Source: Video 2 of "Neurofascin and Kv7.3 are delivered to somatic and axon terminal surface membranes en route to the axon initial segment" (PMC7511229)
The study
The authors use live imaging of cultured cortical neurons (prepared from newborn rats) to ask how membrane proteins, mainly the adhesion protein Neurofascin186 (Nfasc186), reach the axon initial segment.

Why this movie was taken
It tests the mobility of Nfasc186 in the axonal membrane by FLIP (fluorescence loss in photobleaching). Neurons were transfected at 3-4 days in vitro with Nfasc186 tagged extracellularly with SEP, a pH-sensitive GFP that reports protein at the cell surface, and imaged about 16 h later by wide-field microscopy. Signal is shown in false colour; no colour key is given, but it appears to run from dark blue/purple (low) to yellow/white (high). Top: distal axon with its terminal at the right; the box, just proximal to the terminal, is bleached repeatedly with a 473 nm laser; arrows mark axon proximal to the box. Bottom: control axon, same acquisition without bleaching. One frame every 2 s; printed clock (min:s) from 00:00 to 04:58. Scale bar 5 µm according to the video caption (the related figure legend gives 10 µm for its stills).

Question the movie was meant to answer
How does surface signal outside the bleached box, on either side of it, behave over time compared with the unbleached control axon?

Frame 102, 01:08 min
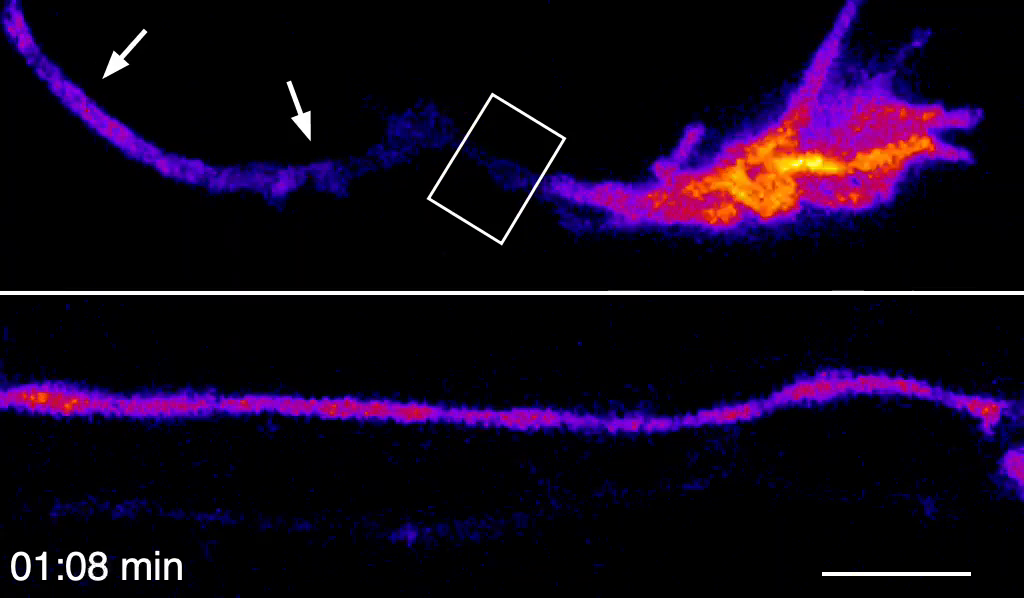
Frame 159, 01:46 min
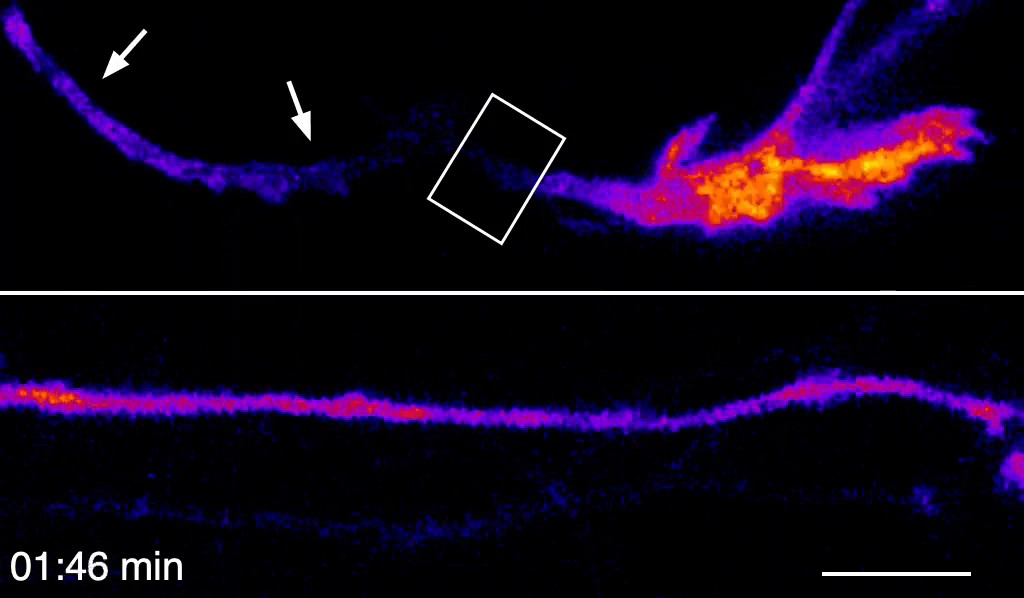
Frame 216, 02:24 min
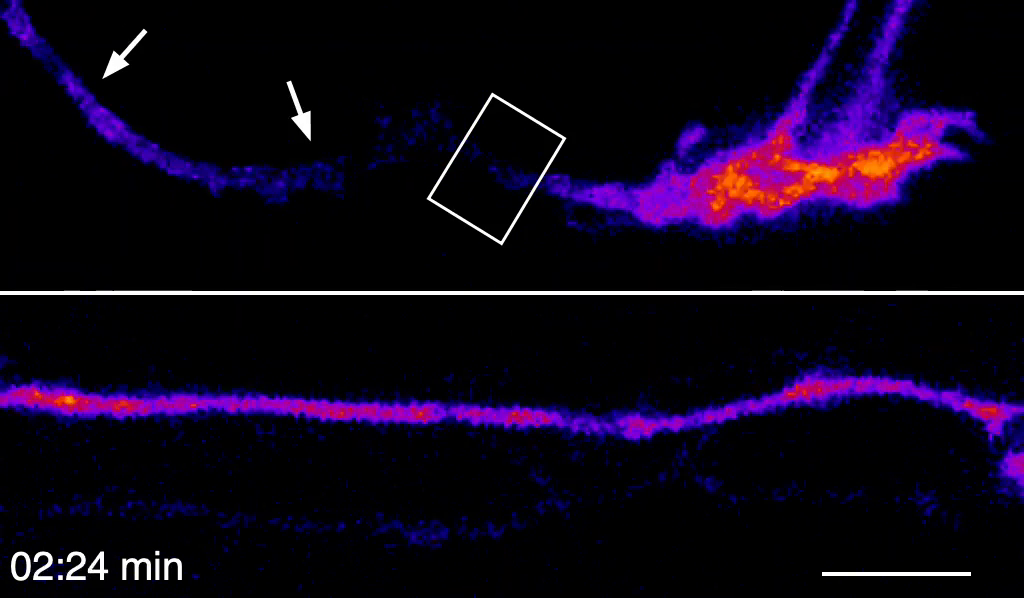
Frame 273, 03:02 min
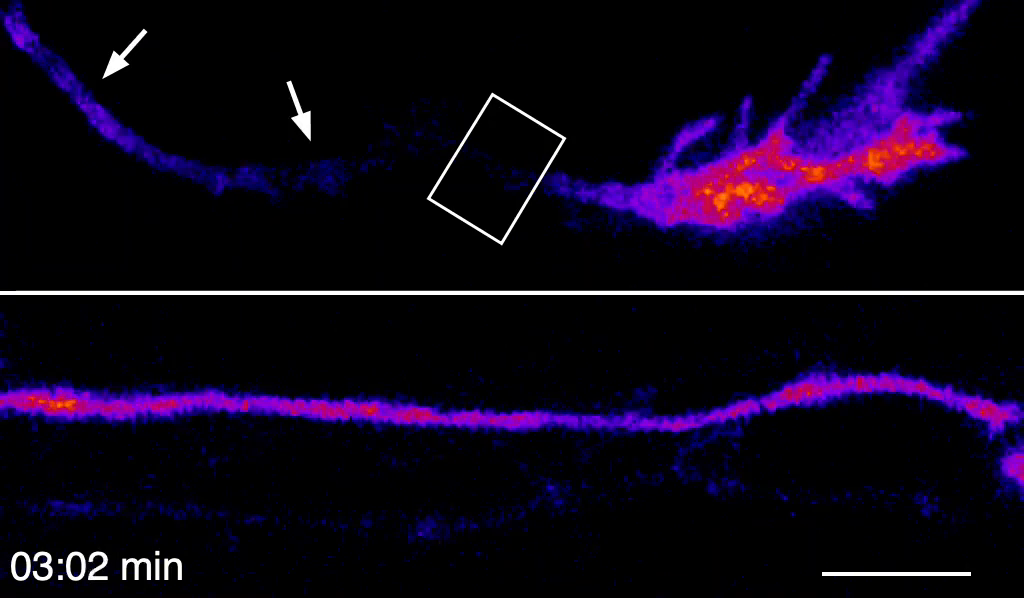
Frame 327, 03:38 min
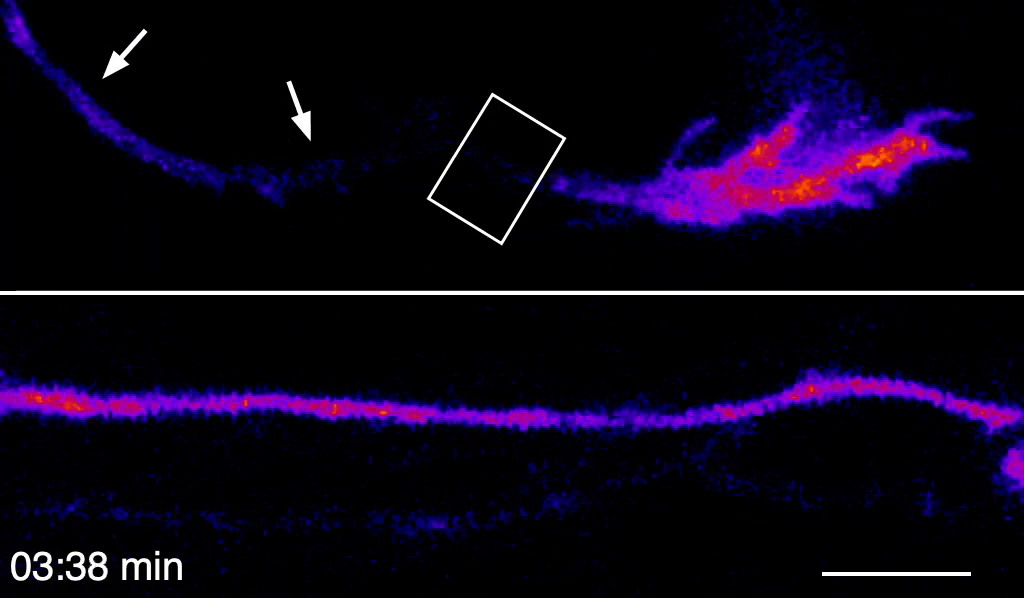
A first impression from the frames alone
Terminal keeps surface Nfasc186 far longer than the shaft, longest at the tip. Seen: the shaft at the nearer arrow and the swelling beside the box are almost at background by about 03:02. The terminal still has roughly half its signal then and about a third at the end, with the brightest membrane at the tip. Known: a large membrane pool draining through a narrow neck empties slowly even when every molecule is mobile. Inference: geometry may be enough, but slower diffusion in the growth cone, local anchoring or adhesion, or surface insertion matched to loss would look the same. If part is insertion or retention, the terminal would be a source or holding pool for Nfasc186, which bears on how it reaches the initial segment.

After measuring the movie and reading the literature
A big axon tip drains slowly, as expected
In one filmed nerve cell, when the axon stalk next to a growing tip was bleached again and again, the wide tip stayed bright longer than the stalk beside the bleached spot, and simple diffusion out of a large dead-end compartment could account for most or all of this.

A growing axon ends in a broad, ruffling sheet joined to a thin stalk. In this one cell (1 of 1 axon filmed this way) the stalk behind the sheet was bleached repeatedly, so surface Neurofascin wandering into the box went dark. The first reader saw the sheet stay bright and asked whether it holds or replenishes its protein. The decisive tests, a free membrane marker in the same terminal and bleaching with fusion blocked, do not exist here, so the cause is inferred.

What is seen: the terminal keeps 0.51 of its displayed signal at 182 s and 0.30 at 300 s, against 0.09 and 0.06 for the stalk at the nearer arrow; the control axon keeps 0.91 and 0.83. This is mainly a contrast with stalk next to the box: farther up, the stalk keeps 0.375 and 0.24. Retention does rise toward the tip at 122 s, but is flat at 182 s, and the tip is brightest only in the last minute, during rearrangement. The black level is clipped, which makes dim stalk look emptier than it is.

Is geometry enough? I took brightness at time zero as membrane amount and let molecules diffuse to the box. With the authors' diffusion coefficient (0.37 um2/s) and the 5 um bar, effective bleaching leaves 0.54-0.57 at 182 s and 0.37-0.40 at 296 s; observed 0.51 and 0.30. The terminal ends with no more than a passive pool would.

Evidence against this reading is substantial. The same model leaves too much signal in the displayed stalk (far stalk 0.45 predicted, 0.23 observed), misses the early terminal hold (1.02 observed, 0.91-0.92 predicted at 30 s), and fails with the figure's 10 um bar. Fitting the stalk instead makes the terminal look 2 to 4 times slower; adding an assumed hidden background shrinks that gap without closing it. Slow growth-cone diffusion, as for NrCAM, or insertion, which the authors report at terminals, stays possible, and the movie cannot separate them. I put 70% on geometry plus display being sufficient.

The source paper prints these stills and states that the terminal loses signal, but plots only a proximal region, whose average near 0.55 is far above this axon's stalk. One Kv7.3 axon in stills looks alike, which weakens a Neurofascin-specific anchor without excluding it. Slow emptying of a large head through a narrow neck is established theory. What remains new is only the measurement of one terminal.

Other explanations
None of these is directly tested (1 axon).
(a) Slower effective diffusion in the growth cone (adhesion, actin coupling, folded membrane) as a necessary extra: about 17%. For: shaft-fitted models want a terminal D 0.27-0.49 of the shaft's; NrCAM, a related adhesion protein, has median D 0.09 um2/s and partly confined tracks in growth cones. Against: published D already gives as much retention as seen; ankyrin-G binding is not needed for terminal surface accumulation.
(b) Surface insertion replacing losses as a necessary extra: about 10%. For: the paper reports fusion at terminals; a source of 0.07-0.22% of starting density per s fits as well as slower D (rms 0.045-0.053 v 0.046-0.049), and total terminal signal briefly exceeds its start. In 1D the source fitted slightly worse (rms 0.131 v 0.117). Against: no plateau; the one clear rise (0.36 at 230 s to 0.45 at 250 s) accompanies changing out-of-focus haze, so focus and clipping could produce it. (a) and (b) cannot be separated here.
(c) Pure display artefact: about 3%. The difference survives an assumed offset of 20 (0.37 v 0.27), though the far shaft then exceeds the terminal (0.44 v 0.37).
(d) Tip anchoring: not supported; the tip leads only in the last minute, and a distal rise is also what passive draining predicts.

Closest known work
Nearest: PMC7511229 (source, opened): same cell and visible pattern; terminal draining not separately plotted or discussed in the passages read.
PMC3365919 (opened): theory of freely diffusing membrane molecules in a bulky head with a narrow neck; long residence from geometry alone (hundreds of seconds in a spine). Same principle, different compartment.
PMC12709255 (opened): simulated bouton FRAP; geometry alone changes apparent mobility. Mostly soluble and vesicle proteins.
PMC4598626 (opened): exocytosed synaptic vesicle protein confined in boutons for up to 80 s, partly by endocytic adaptors and an inferred barrier. Similar retention, different protein and mechanism.
PMC5977936 (opened): NrCAM tracking in growth cones, median D 0.09 um2/s; no shaft comparison in the passages read.
Left as new: only the numbers for one terminal. Seven searches returned no other FLIP study of Nfasc186 at a terminal.

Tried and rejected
- Tip as lasting longest-lived compartment: rejected.
- Terminal saturation: rejected, no pixel at or above 250.
- Held frames: each image shown 3 times; only distinct ones used.
- Separating insertion from slow diffusion by curve shape: failed in 2D, both fit alike.
- Video 3 as a drain test: about 20,000 saturated pixels at start and end.
- Video 5: AIS only.
- First lookup script ran out of memory; redone.
- Model limits: membrane amount taken from displayed intensity at time zero, shape fixed, 2D shaft fit poor (rms 0.08-0.09) and 2D swelling over-predicted.

